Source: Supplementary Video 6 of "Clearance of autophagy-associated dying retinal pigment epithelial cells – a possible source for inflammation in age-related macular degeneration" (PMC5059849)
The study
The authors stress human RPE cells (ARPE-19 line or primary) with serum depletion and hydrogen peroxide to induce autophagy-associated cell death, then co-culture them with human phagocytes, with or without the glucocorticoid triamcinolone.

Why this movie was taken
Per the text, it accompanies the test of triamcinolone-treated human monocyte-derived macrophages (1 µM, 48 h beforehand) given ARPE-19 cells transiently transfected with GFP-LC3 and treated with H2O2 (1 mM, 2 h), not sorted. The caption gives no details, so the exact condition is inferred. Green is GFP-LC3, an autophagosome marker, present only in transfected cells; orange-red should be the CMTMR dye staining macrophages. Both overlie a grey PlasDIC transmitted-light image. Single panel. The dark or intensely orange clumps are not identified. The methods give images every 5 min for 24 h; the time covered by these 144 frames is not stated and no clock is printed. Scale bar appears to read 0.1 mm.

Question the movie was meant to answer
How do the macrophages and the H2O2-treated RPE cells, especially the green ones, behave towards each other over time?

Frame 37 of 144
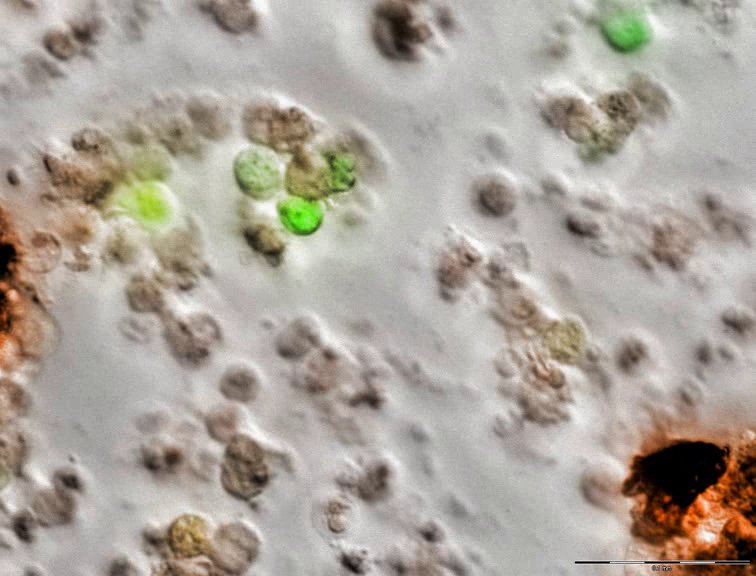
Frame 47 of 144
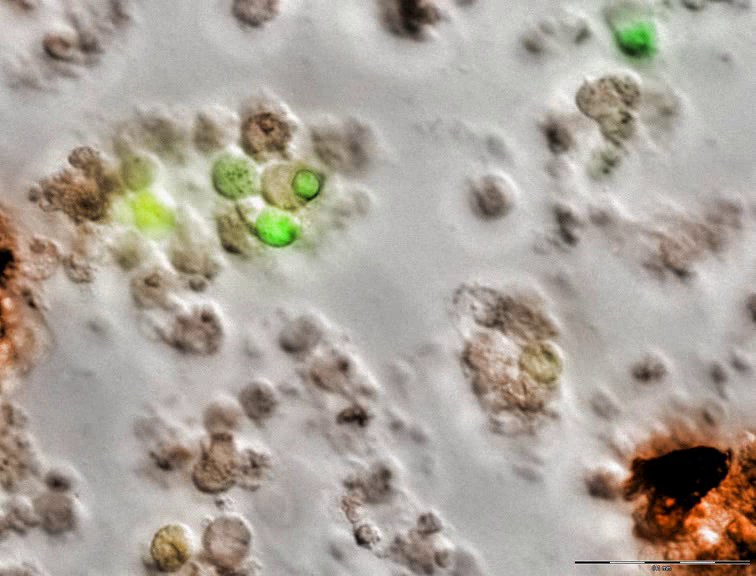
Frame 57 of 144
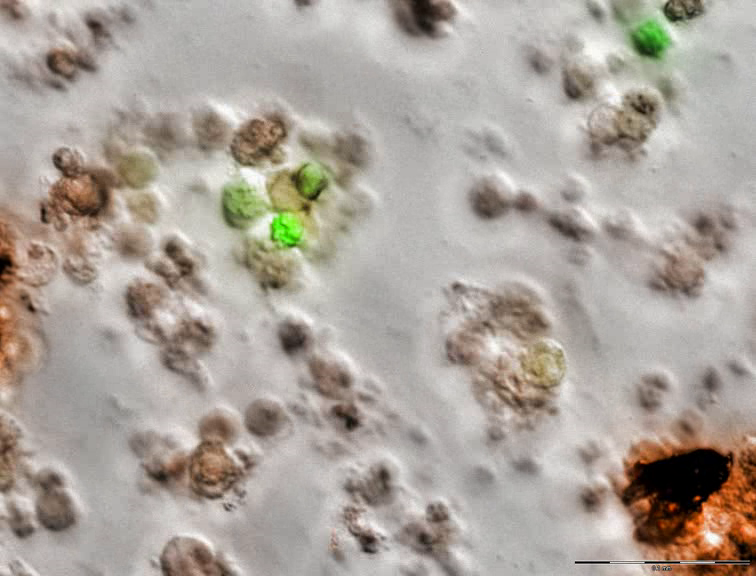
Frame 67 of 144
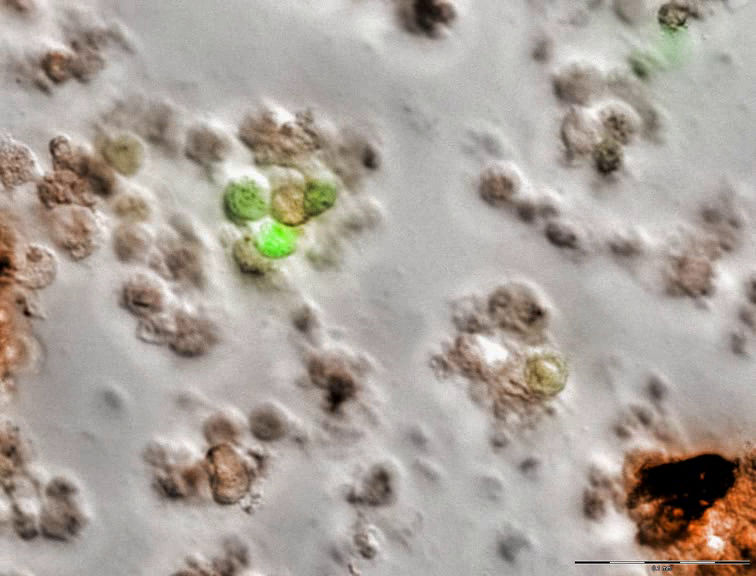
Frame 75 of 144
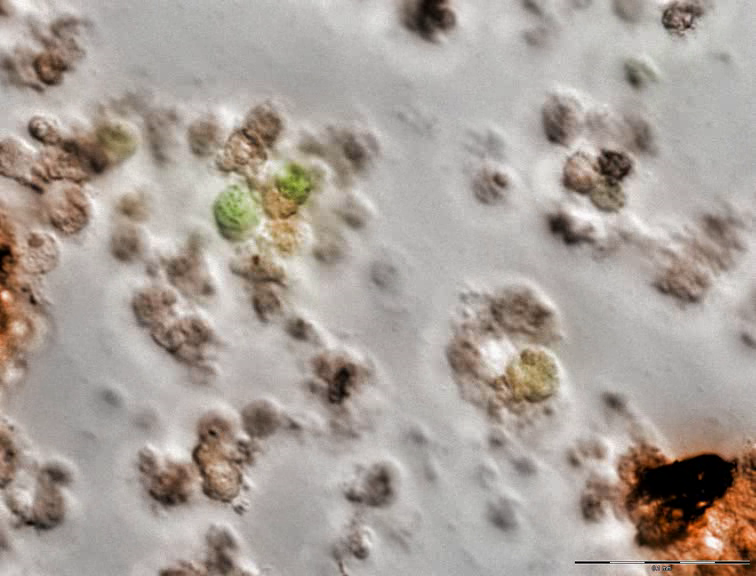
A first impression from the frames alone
A dying GFP-LC3 cell crumples, recovers its round shape, balloons a lobe and then empties. Seen: between frames 50 and 54 the cell goes from smooth to small and crumpled while staying bright. It is smooth again by about 62-67, bulges downward at 70, and is a faint haze at 74-75. A later central cell also puts out a pale lobe around frame 82 before it empties. Inference: shrinkage was reversible, so the membrane still held and the cell may have been regulating volume before control failed. This does not fit simple one-way apoptotic shrinkage.

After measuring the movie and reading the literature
Dying retinal cell bubbles, smooths, balloons, then empties
A stressed green-tagged retinal cell suddenly turns knobbly, smooths out, pushes out a balloon-like lobe and loses its green contents within about three frames; 9 of 24 green cells followed in two other movies of the paper go through a similar compact-then-swell-then-empty order, which looks like familiar apoptotic blebbing ending in rupture, although no death marker was imaged.

No permeability dye, caspase reporter or 3D volume exists in these movies, so the cause of the sequence is untested. What can be tested is whether it is real, how often it occurs and whether it needs a special explanation.

When an apoptotic cell is not eaten, it usually contracts and blebs, later swells, and finally bursts. Cell A follows that order: smooth to frame 51, abruptly knobbly and compact at 52, smoother at 61-66, a lobe at 69-70, a ghost by 75. Neighbours do not change at the same moment and no frames repeat. Green stays through the knobbly stage, then falls from 75 to 6 units between frames 72 and 75. A protein-sized marker was thus held until late, which does not prove a membrane tight to ions or dyes.

"Recovers" must be narrowed. Area was 1085 px just before, 1016 while knobbly, 975 when smoother and 1186 only with the lobe; texture after smoothing overlaps with the knobbly stage. The shrinkage by fixed threshold lies within the cell's earlier variation. Smoothing is therefore mainly a visual judgement, and active volume regulation is not needed.

The count: in the main movie the full order is seen in 1 of 5 green cells, and a lobe before loss in 2 of 5. In Videos 5 and 7, 9 of 24 cells go compact, then bright and rounded or lobed, then empty (6 of 13 and 3 of 11). One Video 7 cell goes from about 305 to 212 and back to about 300 px before its lobe, better evidence of re-expansion than cell A. The other 15 of 24 do not show it clearly; some fade, one fragments into beads, and some are taken up or torn by phagocytes. The scoring was unblinded. So this is one common course, not the rule.

The paper shows the movie only for engulfment; its flow data and its own caveat allow late and necrotic cells, and its figures for this experiment give percentages, not single-cell courses. Blebbing followed by ballooning and lysis is known from time-lapse in macrophages (PMC5216131), and an oxidant-treated blebbing cell losing calcein from H9c2 (PMC1831770).

I conclude that cell A is most likely apoptotic blebbing ending in secondary necrosis (75%), a new case of a known kind. What is new is only the case and the rough count: in this clearance model, a fair share of LC3-positive cells seem to empty themselves among phagocytes.

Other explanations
1. Rotation, focus or an overlying cell fakes the shape change in cell A: about 10%. For: single plane, mobile cluster, a brownish cell touches it; smoothing is weak in the texture measure. Against: neighbours stay in focus and the order recurs in 9 of 24 other cells.
2. Active volume regulation (first reader): about 5%. Against: area rose only with the terminal lobe in cell A. The Video 7 cell did regain area before its lobe (212 to 289-320 px), which is compatible with it, but passive swelling fits equally.
3. Stripping or biting by the companion cell: about 5%. For: contact at 56-72, and green material does enter a phagocyte cluster in Video 7. Against: no green appears in the companion at 75-78 and a ghost stays.
4. Primary lytic death (oncosis, necroptosis, gasdermin) with an initial compact stage: about 5% and not separable here without caspase or MLKL tests.
5. Bleaching or saturation: rejected; loss frames differ widely between cells of one field (for example Video 7: 30 to 130).

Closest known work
Nearest opened: PMC5216131: time-lapse of etoposide-treated macrophages, apoptotic blebbing, then membrane ballooning and lysis, dependent on DFNA5/GSDME. Same order; differs in cell, trigger and in testing mechanism.
PMC1831770 (opened): H9c2 cells under oxidant tBHP; a blebbing cell shrinks, then loses calcein and gains ethidium. Same: oxidant, blebbing, loss of a soluble green marker. Differs: cell, oxidant; no smoothing or lobe in the passages read.
PMC12697764 (opened): HeLa shrinkage and blebbing; secondary necrosis independent of GSDME.
PMC8720079 (opened): loaded dextrans largely lost at the lytic stage in anti-Fas-treated cells.
Abstract only: PMC10657445 (NINJ1 in H2O2-induced and secondary necrosis), PMC5253725.
Left as new: only the case, GFP-LC3 ARPE-19 cells in this H2O2/macrophage model, and a rough count (9 of 24). No such description was found in a limited search.

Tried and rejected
Green drop at 60->61 as a first leak: rejected; in a Video 7 cell displayed core green fell 139 -> 25 and came back to 147 as the cell darkened and cleared.
Area as proof of reversible shrinkage in cell A: rejected.
Texture as proof of smoothing: weak, values overlap.
Tracking the right neighbour before 69 and the left mottled cell before 80 failed or merged with cell A; judged by eye only. The left mottled cell at 104-144 crumples but keeps some green; not counted as a repeat.
Loss frames in a check come from an automatic rule and some tracks drift or jump (for example Video 7 row 10 near the scale bar), so they are not used as rates; the 9 of 24 was read from the image strips.
A universal sequence: rejected by 15 of 24 cells without a clear sequence.

